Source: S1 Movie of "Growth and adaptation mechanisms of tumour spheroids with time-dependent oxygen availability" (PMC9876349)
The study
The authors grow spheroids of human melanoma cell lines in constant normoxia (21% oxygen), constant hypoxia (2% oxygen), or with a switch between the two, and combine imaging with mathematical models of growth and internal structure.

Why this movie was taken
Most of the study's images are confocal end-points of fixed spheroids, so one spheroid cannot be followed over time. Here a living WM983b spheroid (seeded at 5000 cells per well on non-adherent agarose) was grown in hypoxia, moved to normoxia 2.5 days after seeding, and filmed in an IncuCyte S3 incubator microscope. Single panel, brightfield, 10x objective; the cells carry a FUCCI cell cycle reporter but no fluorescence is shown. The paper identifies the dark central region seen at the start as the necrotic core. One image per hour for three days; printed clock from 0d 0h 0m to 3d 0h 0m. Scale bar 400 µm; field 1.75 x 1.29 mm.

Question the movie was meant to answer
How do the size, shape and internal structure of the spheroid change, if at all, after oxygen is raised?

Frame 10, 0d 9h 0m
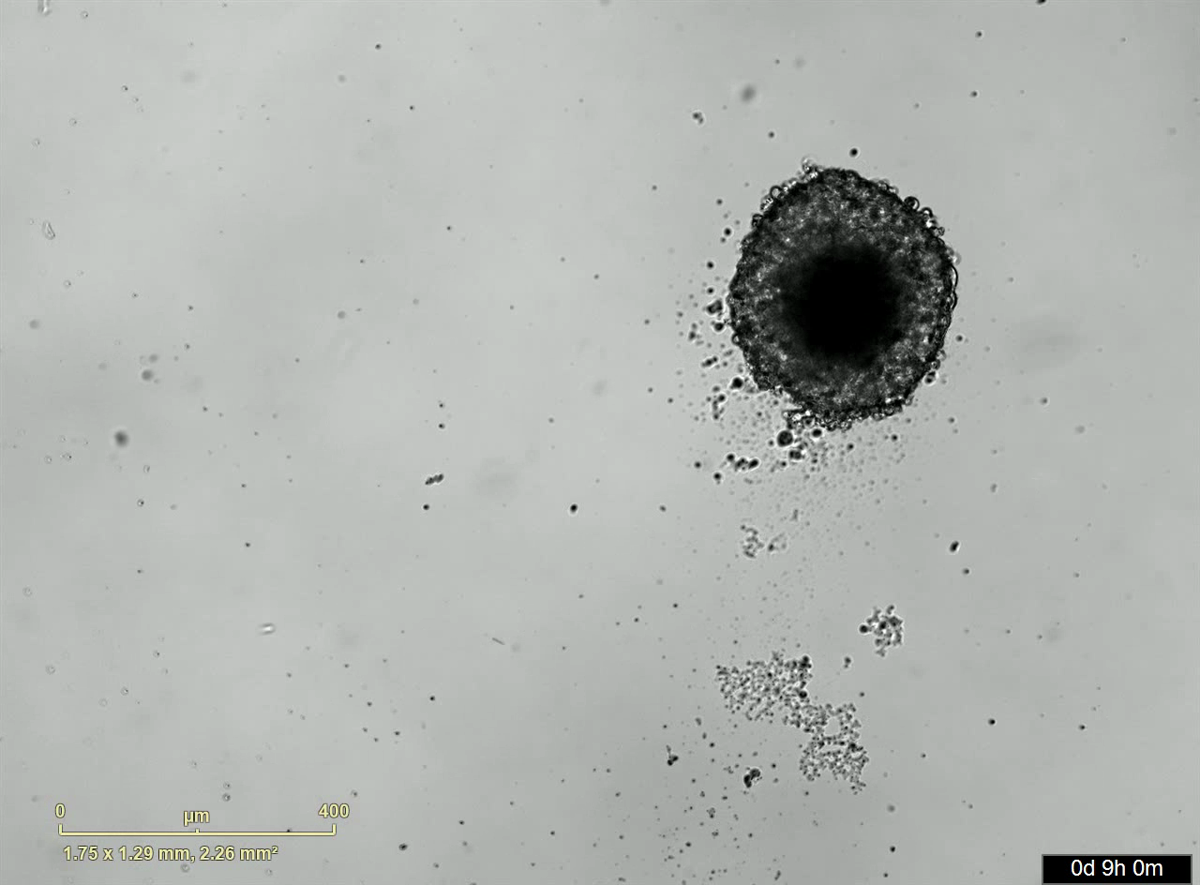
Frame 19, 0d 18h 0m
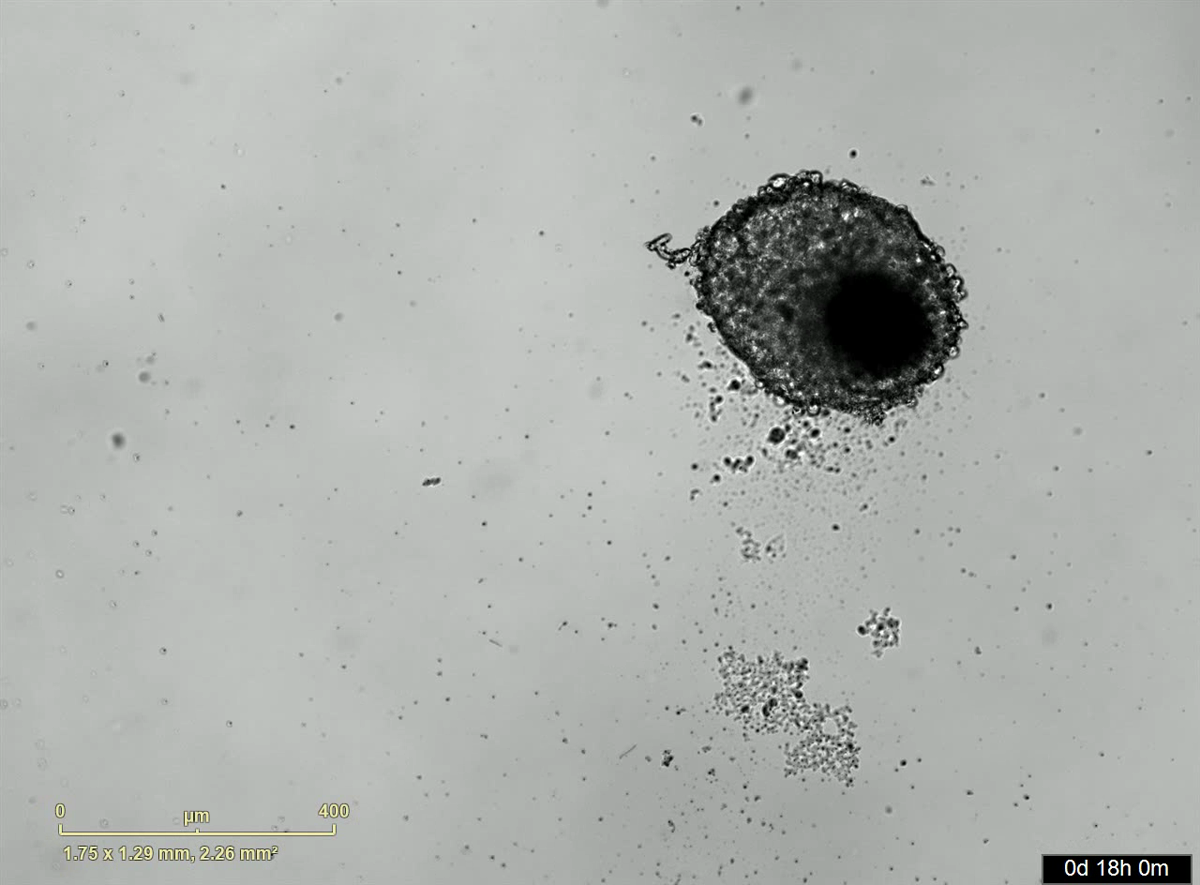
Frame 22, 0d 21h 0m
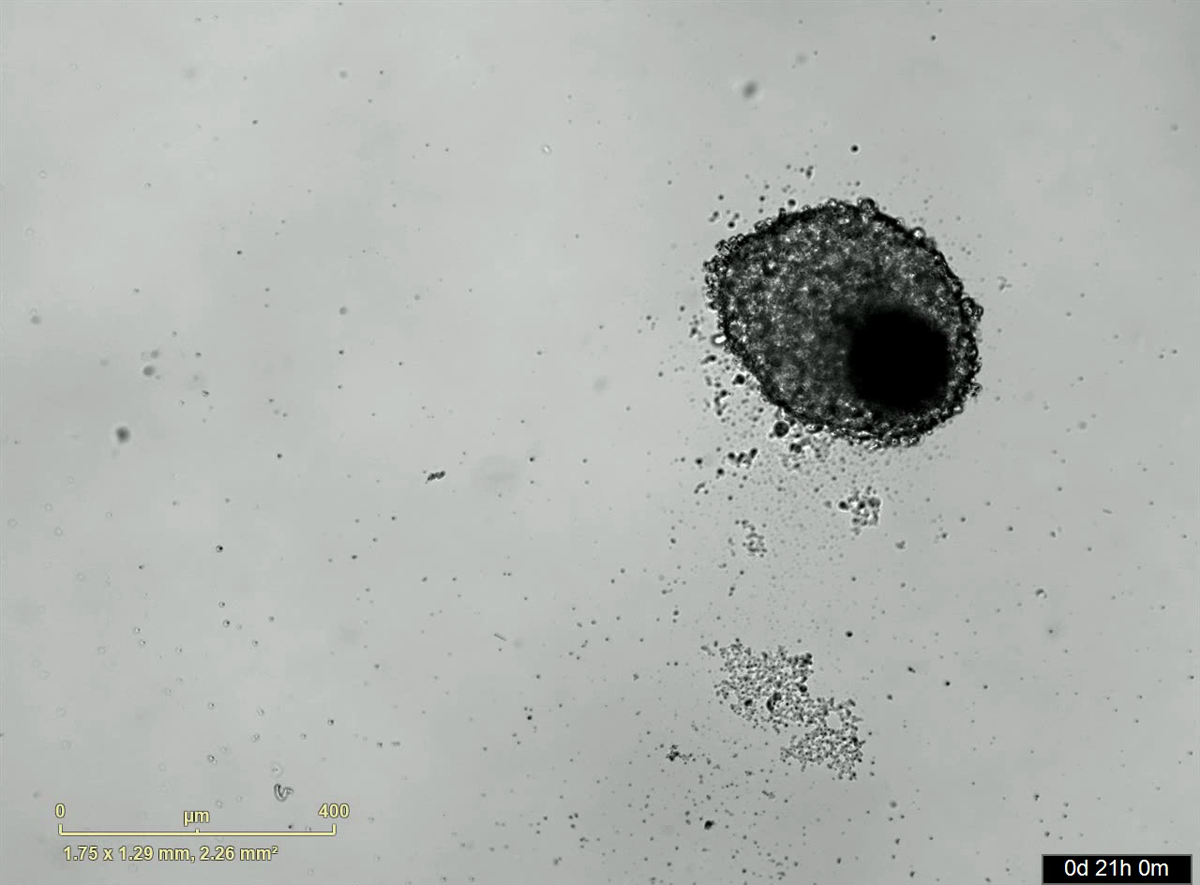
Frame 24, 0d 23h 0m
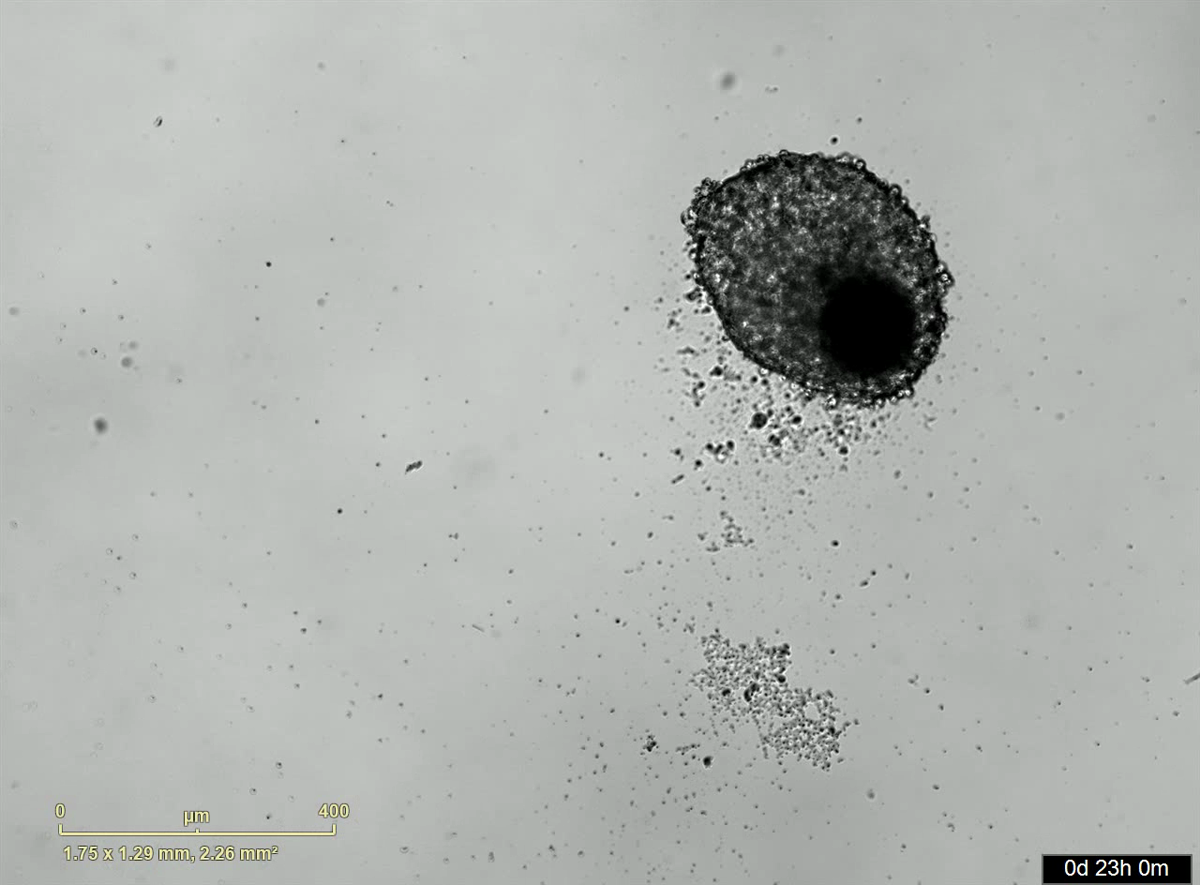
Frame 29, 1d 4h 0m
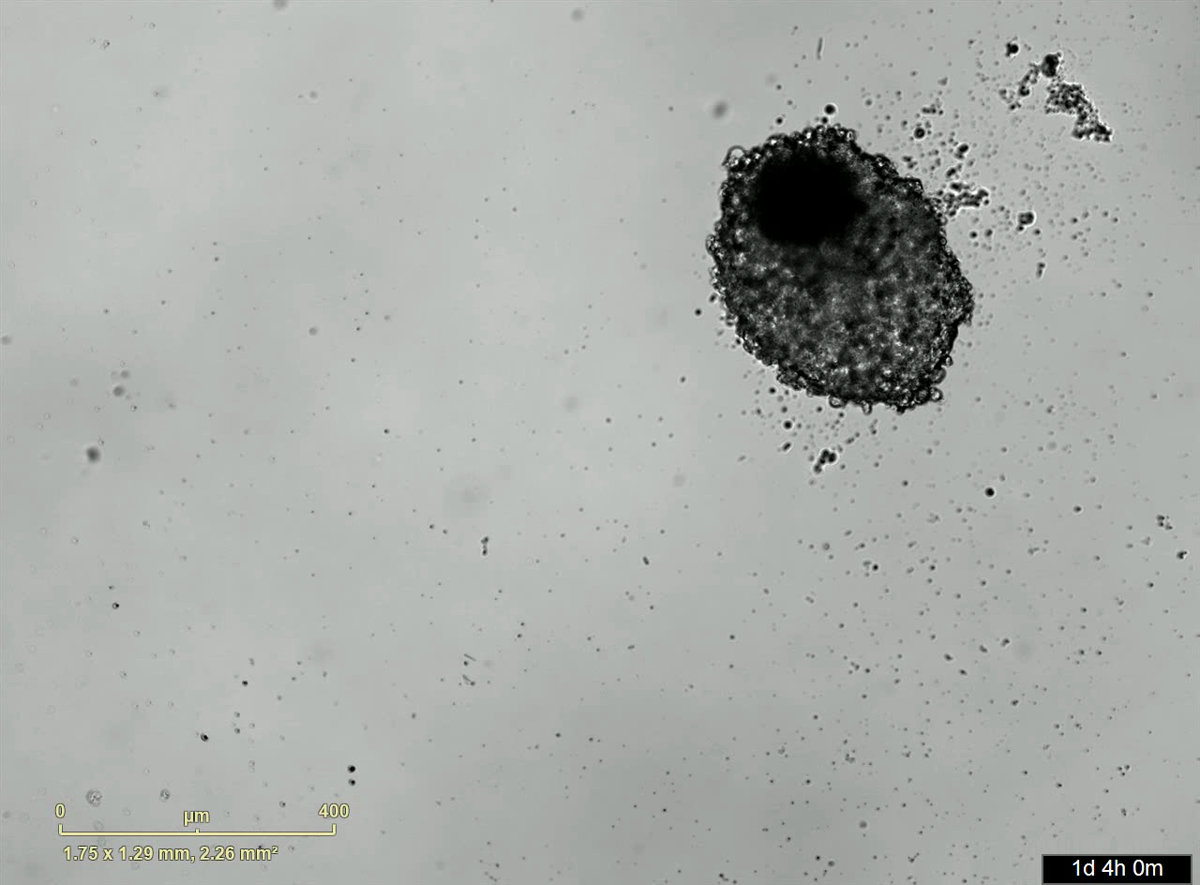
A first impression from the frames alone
The dead core moves to one pole as an intact body many hours before the surface notches. Frames: the core is central at the switch, clearly eccentric by about 0d 14h, and about 70, 90, 108 and 135 µm off-centre at 0d 18h, 0d 23h, 1d 3h and 1d 10h. Tissue opposite it deepens to about 190 then 240 µm, while the cover on its own side thins from about 70 to 40 and then 20-25 µm. The offset survives the reversal at 1d 4h. Inference: one-sided growth could leave the core behind but would not by itself thin the near cover, so the living cells probably rearrange and exclude dead material they adhere to poorly, as in differential-adhesion sorting. The lag of several hours after the switch is far longer than oxygen diffusion over this distance, so the slow step is cellular. The mechanism is unproven, and rolling distorts single readings.

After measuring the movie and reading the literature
Dead core drifts to tumour spheroid's edge
In one living melanoma ball returned to normal oxygen, the dead centre stayed central for about ten hours and then drifted to one side while the living layer there thinned, an event the authors filmed, tracked and reported.

The mechanism offered, adhesion-driven exclusion of dead tissue, cannot be tested here: no cell is tracked, nothing is perturbed, and there is no live hypoxic control. What can be tested is the movement, and it is real.

In this one spheroid the dead core stays central for about ten hours after oxygen is raised, then travels to one pole. Its distance from the body's centre is 3-13 µm until 10 h, 44 µm at 14 h, 92 µm at 24 h and 149 µm at 38 h, with scatter of 3-5 µm. The living cover on that side falls from 76 to 38 µm by 18 h, pauses, and reaches 15 µm at 38 h, while the opposite tissue deepens from 88 to 274 µm. 'Intact' is only partly right: the core stays one object but shrinks in appearance from 190 to 154 µm across.

Rolling alone would require the long axis to look 391 µm long at 24 h; it measured 451 µm. Net growth cannot explain 24-38 h, when outline area and estimated living volume are flat at three segmentation thresholds but the core keeps moving. Two results limit this. About half of the late deepening opposite the core comes from the core's own inner edge receding, so part of the shift is shrinkage. And in 0-24 h the living volume rises, so growth may do much of the early work. I favour rearrangement of living cells around the core at about even odds, with near-wall loss plus core shrinkage as the main rival.

The drift recurs in one of two other movies: S2, the same cell line switched later, reaches 85 µm by 59 h, but it grows throughout, so the size-constant phase does not repeat. WM164 releases loose material instead. By eye all eight WM983b thumbnails at this switch become eccentric, WM793b shows no obvious shift, and fixed hypoxic WM983b cores are mostly central. That fits an oxygen link in this line without proving it.

The paper already reports the event. Its text, Fig 5k-l and Fig AA describe, draw and track it in this and four other spheroids, and its Discussion proposes asymmetry and altered adhesion. A referee suggested pressure-driven bursting; slow drift for a day before opening argues against that here. What remains new is a set of thickness and rate measurements in one spheroid.

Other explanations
1. Tilt of an already eccentric body: about 10% as sole cause. Against: a tilted 149 µm offset seen as 92 µm predicts a projected major axis of 391 µm; measured 451 +/- 4 at 24-28 h and 452 +/- 5 at 34-38 h. The offset survives the reversal. Limit: assumes a prolate body with the core on its axis; weaker before 18 h, and the core-axis angle reached 28 degrees at 23 h.
2. One-sided growth alone: about 15% over the whole event. For: area and estimated living volume rise during 0-24 h, and S2 grows as its core drifts. Against: 24-38 h drift at constant outline.
3. Loss or death of near-side wall, with one-sided shrinkage or clearing of the core: about 25%. For: the core shrinks, inner-edge recession accounts for about half of the late far deepening, and debris lies nearby. Against: the outer pole does not retreat and the core later protrudes bodily (frames 40-73).
4. Bursting from unbalanced pressure after core lysis, the referee's proposal in s006: about 10%. For: S3 looks like a burst. Against here: slow steady drift over more than 24 h before the surface opens.
5. Optical shadow or focus: about 3%; edge contrast stays 0.13-0.17.
6. Timing unrelated to oxygen: about 15%. Fixed hypoxic WM983b cores are mostly central by eye (Fig B), but there is no live control.

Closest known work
Nearest: PMC9876349 (source, opened): same spheroid, same core movement, same tracking and a near-identical adhesion hypothesis. Left as new: only the cover thickness, rate and 24-38 h plateau measurements, in one spheroid.
PMC7455028 (opened at search terms): inert beads are carried inward by cell flow; same principle of passive material moved by living cells, opposite direction, no core displacement.
PMC7788919 (opened at search terms): adhesion sorting in living stem-cell aggregates, pattern varies; no dead core.
PMC8624153, PMC3925315 (search openings only): differential-adhesion sorting.
Nine searches found no other report of an intact necrotic core moving to one pole.

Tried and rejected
A check gave no output and a check failed on a script error; repeated as a check. Tilt as sole cause rejected for 24-38 h. Body-threshold test at 0.08, 0.12, 0.16 passed for 24-38 h but not 0-11 h. Straight-line fits to near cover for 11-24 h are poor because thinning is stepwise, so tabulated values are used. The plateau was looked for in S2 and not found. Single-ray cover readings were replaced by medians.

